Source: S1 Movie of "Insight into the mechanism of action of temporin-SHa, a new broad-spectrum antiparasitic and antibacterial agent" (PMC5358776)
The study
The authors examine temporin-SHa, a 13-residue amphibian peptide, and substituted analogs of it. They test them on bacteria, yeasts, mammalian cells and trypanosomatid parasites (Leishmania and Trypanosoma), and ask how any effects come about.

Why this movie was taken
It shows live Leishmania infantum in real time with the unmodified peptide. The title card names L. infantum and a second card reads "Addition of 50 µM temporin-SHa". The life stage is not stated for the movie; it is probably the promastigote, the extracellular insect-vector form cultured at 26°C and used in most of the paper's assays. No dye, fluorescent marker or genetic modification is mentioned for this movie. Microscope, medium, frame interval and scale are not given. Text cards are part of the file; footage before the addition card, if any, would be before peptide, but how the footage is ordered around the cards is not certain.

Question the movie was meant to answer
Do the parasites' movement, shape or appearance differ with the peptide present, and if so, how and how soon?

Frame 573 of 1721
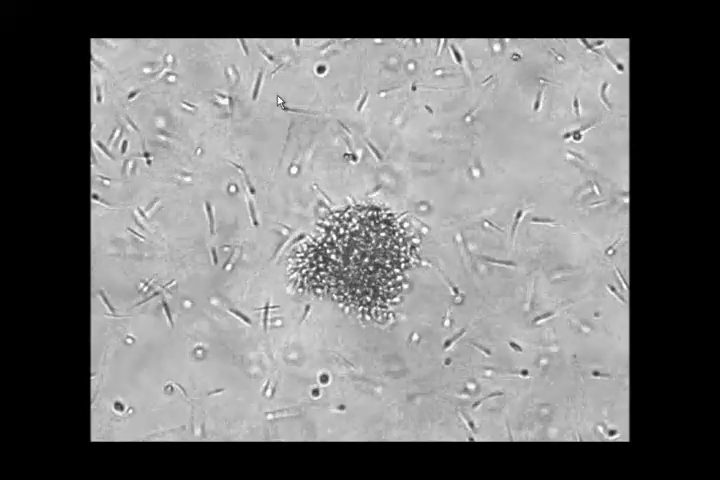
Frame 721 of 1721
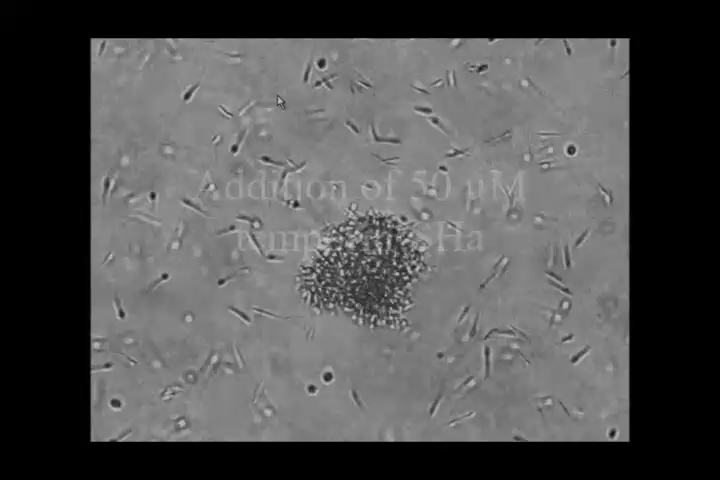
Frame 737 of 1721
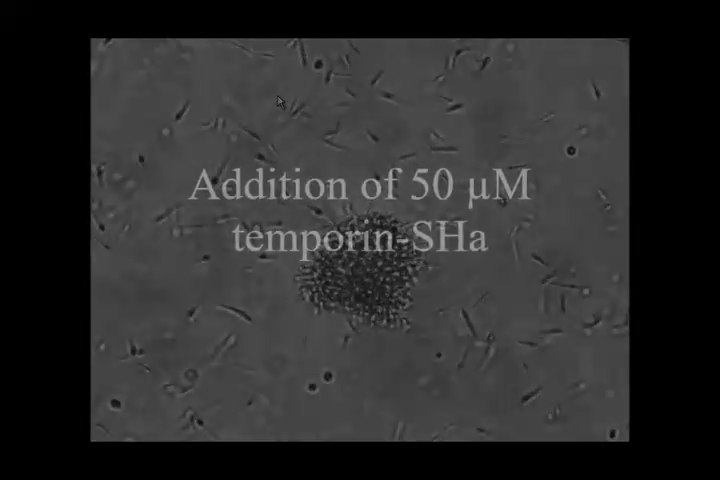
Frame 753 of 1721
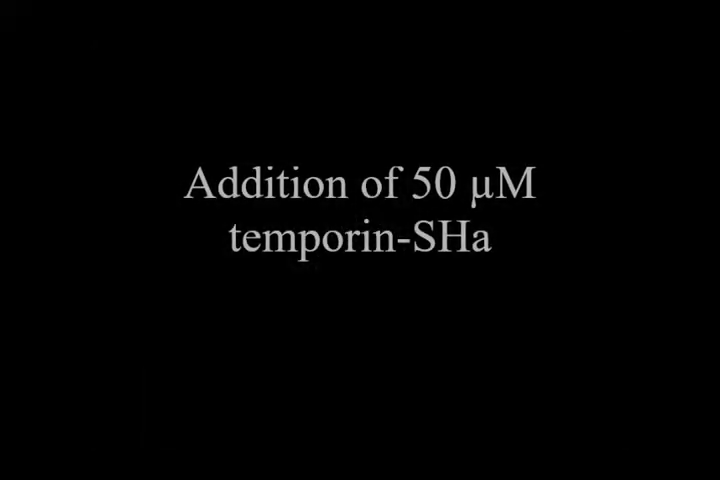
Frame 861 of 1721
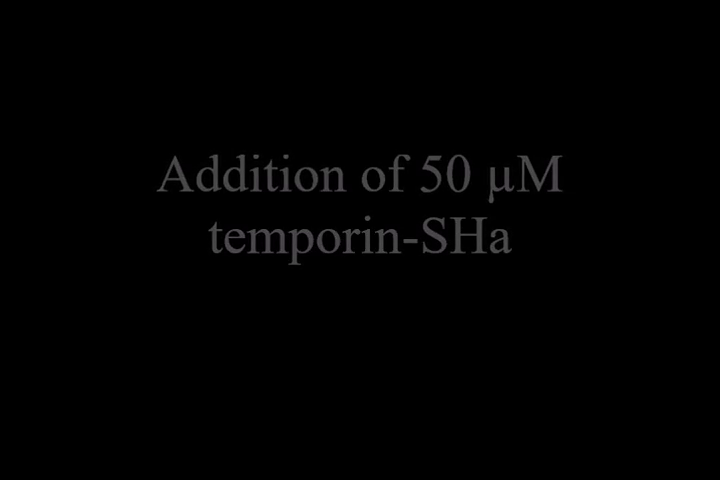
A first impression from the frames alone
Rapid rounding means the microtubule corset yields or is overridden, so simple membrane perforation may not be enough. Earlier whole-movie measurements put near-round bodies at 13-20% of in-focus cells in the control, about 54% at the 1 min label and about 70% after 15 min. Most of the shape change therefore precedes the first treated view. Trypanosomatid subpellicular microtubules are known to be very stable and can hold cell shape even after detergent removes membrane, so a merely leaky cell could stay a stiff spindle. Inference: either the cells swell hard enough to deform the corset, which needs a membrane that still retains large solutes, or an ion influx such as calcium loosens the microtubules. Discrete dark bodies persist, which fits swelling or collapse without complete dissolution. Volume, calcium and tubulin are not measured.

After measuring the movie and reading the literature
Frog peptide turns slender parasites short and round
After a frog peptide is added, slender Leishmania parasites are mostly short, still, oval or round bodies within minutes and Trypanosoma cruzi follows more slowly, but the film cannot show why, nor that the cells' internal skeleton gave way.

The cause of the rounding cannot be tested here: there is no vehicle-only film, and volume, calcium and tubulin were not measured. What can be seen is a change of shape in one field of each of two species.

Untreated Leishmania infantum are slender swimmers: 35 of 158 dark in-focus bodies are near-round and 70 of 158 clearly long. At the 1 min label after 50 µM temporin-SHa, 37 of 61 are round and 5 of 61 long; after 15 min 118 of 193 are round. The effect is real, but its timing was overstated. Between frames 964 and 970 the microscope is refocused, and the very same cells turn thinner. In the sharper focus just afterwards only 29 of 73 are round. About half of the rise in roundness therefore comes after the 3-4 min labels. Loss of long bodies is early, yet not complete: counting paler bodies, 26 of 109 are still long at frame 1000 against 110 of 206 in the control. Single Leishmania were hardly ever caught rounding (3 of 26 elongated tracks).

Trypanosoma cruzi repeats the effect more slowly: 29 of 302 round in the control, 28 of 123 at the 1 min label, 172 of 231 at the end, through teardrops that keep a flagellum. End-on viewing cannot explain settled, flagellated round bodies.

I favour an osmotic explanation: a leaky membrane lets in salt and water and the pellicle bends. Depolarisation in the paper supports a fast leak (Fig 7). Against it, tracked T. cruzi cells do not gain volume (ratio 1.02, n=62), and Leishmania sizes cannot be compared across the refocus.

The first reader's contrast between perforation and swelling is too sharp, because small pores cause swelling. Nor need the corset fail: promastigotes round during development without microtubule remodelling (PMC9505065). Retention of large solutes meets a counter-result, about 78% enzyme release at 40 µM by 15 min (Fig 6), although those cells received some 40 times more peptide each. Apoptosis-like death is too partial and late (Fig 10).

The paper reports altered shape (Fig 8) but does not count rounding or discuss the cytoskeleton. The nearest opened paper, PMC3104953, already describes osmotic lysis of Leishmania by a peptide, and PMC11547375 proposes cell-volume increase for this one. What remains new is modest: counts from live film and a species difference, one movie each. A vehicle addition, osmotic protectants and tagged tubulin would decide.

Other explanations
1. Large-hole lysis with collapse (about 15% as first cause; likely later). For: at 40 µM SHa and 10^6 cells/ml about 78% of a 61 kDa enzyme is outside at 15 min and about 82% of cells are PI-positive by 12-15 min (Fig 6), against lasting solute retention; Fig 8I shows a flattened leaf. Against: about 40 times less peptide per cell in the movie (arithmetic); dark bodies persist; 10 µM depolarises without enzyme loss.
2. Calcium loosens microtubules (about 8%). For: possible with any leak. Against: unmeasured, and not needed.
3. Vehicle or dilution shock (about 8%). For: 5X peptide solution was used in the time-kill assay; the movie's vehicle is unknown. Against: no recovery by the end, gradual T. cruzi rounding. Not excluded.
4. End-on spindles or focus as the whole effect (about 5%). For: refocus changes the round share by over 20 points in the same cells. Against: 118 of 193 round when settled, T. cruzi 172 of 231 lying flat with flagella visible on many.
5. Apoptosis-like rounding (about 4%). For: mitochondrial depolarisation at 5 min with 6 µM SHa (Fig 9). Against: DNA fragmentation is about 22% at 50 µM SHa (Fig 10A) after 48 h, too partial and late for the movie.

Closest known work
Nearest opened: PMC3104953 (passages): BMAP-28 on L. major, 'early osmotic cell lysis', vacuole swelling by electron microscopy. Same mechanism class; different peptide, fixed cells, no rounding time course in the passages read.
PMC5358776 (opened, source): same peptide; leak, depolarisation, shape damage.
PMC11547375 (opened, passages): TSHa and dimer on Leishmania; proposes ion-flow change, increased cell volume and rupture (amastigotes), not filmed.
PMC9505065 (opened, passages): promastigote rounding without microtubule remodelling; developmental, hours. Cites Darling 1990 and Dagger 2013 (titles only seen).
PMC7555312 (opened, term search): temporin-SHe; no matching promastigote rounding passage.
PMC6272152 (opened; no match for round, swell, shape, morpholog). PMC12162945 (opened; no promastigote rounding passage).
PMC5664200, PMC4975595, PMC8446801: search result only.
Left as new: counts of rounding in a live film and the slower T. cruzi course, one movie per species; no new mechanism.

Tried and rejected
My earlier reading that loss of long bodies was nearly complete by 1 min: narrowed, since pale long bodies remain (17 of 86 at frame 898, 26 of 109 at frame 1000). My earlier 'refocus or cut': now seen as refocus of the same cells. L. infantum swelling then shrinkage, and apparent re-elongation at 4 min: rejected as focus effects. Single-cell rounding: L. infantum 3 of 26, T. cruzi 11 of 25 elongated tracks ended round; the latter can include regression to the mean. Early L. infantum tracks even went slightly longer, AR 1.34 to 1.42 (n=57, p=0.017), again across the refocus. Rise in bodies per frame (about 60 to 190) is read as settling (inference). Motility was not compared by frame difference because playback speeds differ.

